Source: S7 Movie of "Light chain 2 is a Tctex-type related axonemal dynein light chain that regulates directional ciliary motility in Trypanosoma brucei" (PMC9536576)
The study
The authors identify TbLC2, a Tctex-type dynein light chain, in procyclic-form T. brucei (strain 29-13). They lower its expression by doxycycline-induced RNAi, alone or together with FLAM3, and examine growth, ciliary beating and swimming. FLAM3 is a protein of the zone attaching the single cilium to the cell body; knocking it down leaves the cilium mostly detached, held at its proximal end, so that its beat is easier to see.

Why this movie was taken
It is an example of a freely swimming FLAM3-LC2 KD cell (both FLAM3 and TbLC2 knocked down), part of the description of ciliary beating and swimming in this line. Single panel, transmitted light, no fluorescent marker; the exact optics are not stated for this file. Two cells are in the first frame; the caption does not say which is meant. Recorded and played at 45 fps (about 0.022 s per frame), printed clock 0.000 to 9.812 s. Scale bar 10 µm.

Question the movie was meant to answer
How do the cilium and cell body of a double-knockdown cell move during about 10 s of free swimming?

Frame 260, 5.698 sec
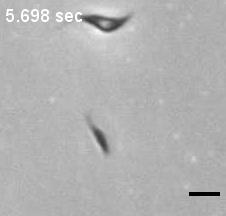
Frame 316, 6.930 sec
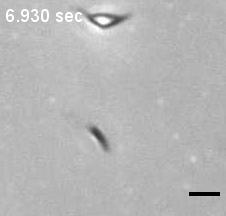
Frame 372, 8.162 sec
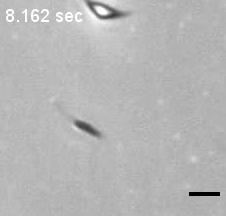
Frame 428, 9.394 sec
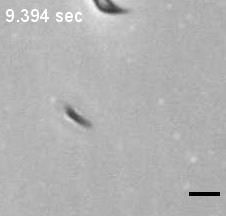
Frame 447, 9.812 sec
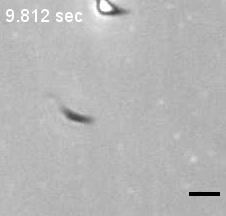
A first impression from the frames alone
A double-knockdown cell still makes a cilium-first run with fast rocking, between long spells of turning. Frames: for most of the first 7 s the slim cell mainly turns and pitches with little net travel. It then drifts about 9 µm with the ciliated end leading, at almost 4 µm/s, while nearby particles stay put, and stalls near 9.4 s. During the run the body rocks with flat tilts about every 0.066 s. Established: tip-to-base beating pulls T. brucei tip-first at about 15-20 Hz, and losing outer-arm components favours reversed, slower beating. Inference: TbLC2 depletion may make the forward beat unreliable rather than abolish it, so the cell switches between modes. At about 15 Hz the run gives only about 0.26 µm per beat, so thrust per beat looks weak even in the forward mode. Incomplete knockdown could explain the same behaviour. The run itself is clear; the wave direction during it is not resolved.

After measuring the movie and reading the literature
Double-knockdown trypanosome still makes a short forward run
One of two filmed trypanosomes, from a line partly depleted of a dynein light chain and of a cilium-attachment protein, mostly turned on the spot and then once moved about 9 µm with its cilium in front, which fits the forward-swim-and-tumble behaviour that the source paper already describes and counts.

Trypanosomes swim cilium-first because bends normally run from ciliary tip to base; when bends reverse, the cell turns. The claim is that a cell depleted of FLAM3 and the dynein light chain TbLC2 still makes a forward run after long turning.

What could not be tested comes first. Wave direction during the run is unresolved: a phase analysis hinted that distal parts lead, but it was inconsistent mid-run, open to aliasing, failed its check on S6 and told nothing on S8. The paper has no FLAM3-only free-swimming movie, and TbLC2 was not measured in the filmed cells.

The run itself is real, and it is one event in 1 of 2 cells. From frame 316 to 428 the slim cell moved 9.1 µm in 2.46 s while background specks stayed put. It travelled toward its ciliated end in every frame from 326 to 428, averaging 3.5 µm/s. Shuffling the cell's own steps rarely gives so long a run (p = 0.0004). Before it, no 2.46-s window passed 1.6 µm/s, though briefer bursts were as fast. The upper cell never ran. The body rocked near 16.4 Hz, but this faded mid-run, and the final 'stall' has only 0.42 s of film.

The likeliest reading, about 75%, is a forward-beating episode in a cell that switches modes often; this is inferred from direction of travel. The rocking rate lies near the line's trapped beat of 15.1 Hz. Against it, the paper's fitted forward dwell of 0.95 s gives only about a 7% chance of one unbroken dwell this long, so hidden reversals are possible.

The source paper already reports the behaviour. Its S7 caption describes frequent reversals and futile swimming. Fig 6 shows low persistence in 48% of these cells. Fig 7 and Table 1 show that forward beating persists but with shorter dwells than in FLAM3-only cells (0.95 against 1.57 s) and longer reversals (0.40 against 0.21 s). The authors propose that TbLC2 stabilizes the switch. Sustained translation also appears in S6 and S4, without direction measured; S8 stays put.

Weak thrust per beat is not established. The run gives 0.21-0.24 µm per beat, below crude ratios for FLAM3-only cells (0.37 µm), but those mix different cells and assays. Incomplete knockdown, with 43% of the mRNA left, remains possible. What is left as new is the size of one run in one cell, so interest is low.

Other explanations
(a) Incomplete knockdown: LC2 mRNA is still 43.4 ± 3.8% of wild type in this line, so residual TbLC2 could support the run. Against: no per-cell level; compatible with the main reading. About 40% as a contributor.
(b) FLAM3 loss alone suffices: FLAM3 KD cells also reverse (about 10% of time; dwells 1.57 s forward, 0.21 s reverse) and only about 25% are highly persistent. Against: low-persistence cells are 48% of FLAM3-LC2 KD and few in FLAM3 KD. About 35% for this cell.
(c) Weak thrust per beat in the forward mode: 0.21-0.24 µm here against crude ratios 0.37 (FLAM3 KD, 4.48/11.95) and about 0.47 (uninduced). Against: those mix 10-s net velocities with frequencies of other, trapped cells; S6 moved at similar speed with a weak 13.7-14.5 Hz body rock; one projected cell cannot decide. Lower bend amplitude (1.11 against 1.25 rad) and higher asymmetry (1.35 against 1.11) in the paper would explain it. About 25%.
(d) Drift, flow or focus artefact: excluded for translation, specks fixed and the upper cell moved independently. Under 3%.
(e) The run is driven by base-to-tip waves: cilium-first travel argues against, but direction is unresolved. About 7%.

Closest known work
Nearest: PMC9536576 (source, opened). Same line, same movie, same claim that forward beating persists while switching increases. Left as new: only the length and speed of this one run and its projected distance per beat.
PMC11971395 (opened, passages): Leishmania; distal docking-complex deletion lowers tip-to-base and raises base-to-tip beating, LC4-like deletion raises frequency and speed. Same idea, other organism and proteins.
PMC4640498 (opened, passages): T. brucei IC138 knockdown, abnormal motility still generally tip-to-base; inner-arm protein, beat direction not scored per cell.
PMC4541047 (opened, passages): FLAM3 RNAi in procyclic cells lengthens the unattached cilium; no swimming data in the passages read.
PMC6002391 and PMC3499580: search results only, not opened.

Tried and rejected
Drift or flow and repeated frames: rejected. Run as a chance grouping of this cell's own steps: rejected, p = 0.0004, one cell, run chosen afterwards. A run in the upper cell: not found. Wave direction from phase along the cilium: failed validation on S6 and uninformative on S8, not used. Rocking through the whole run: rejected, it fades mid-run. Firm stall: not established, 0.42 s of film left. Negative along-axis velocity in a check was an axis-sign error, corrected in a check. S6 tracking in a check included the cilium; replaced by body-only tracking.

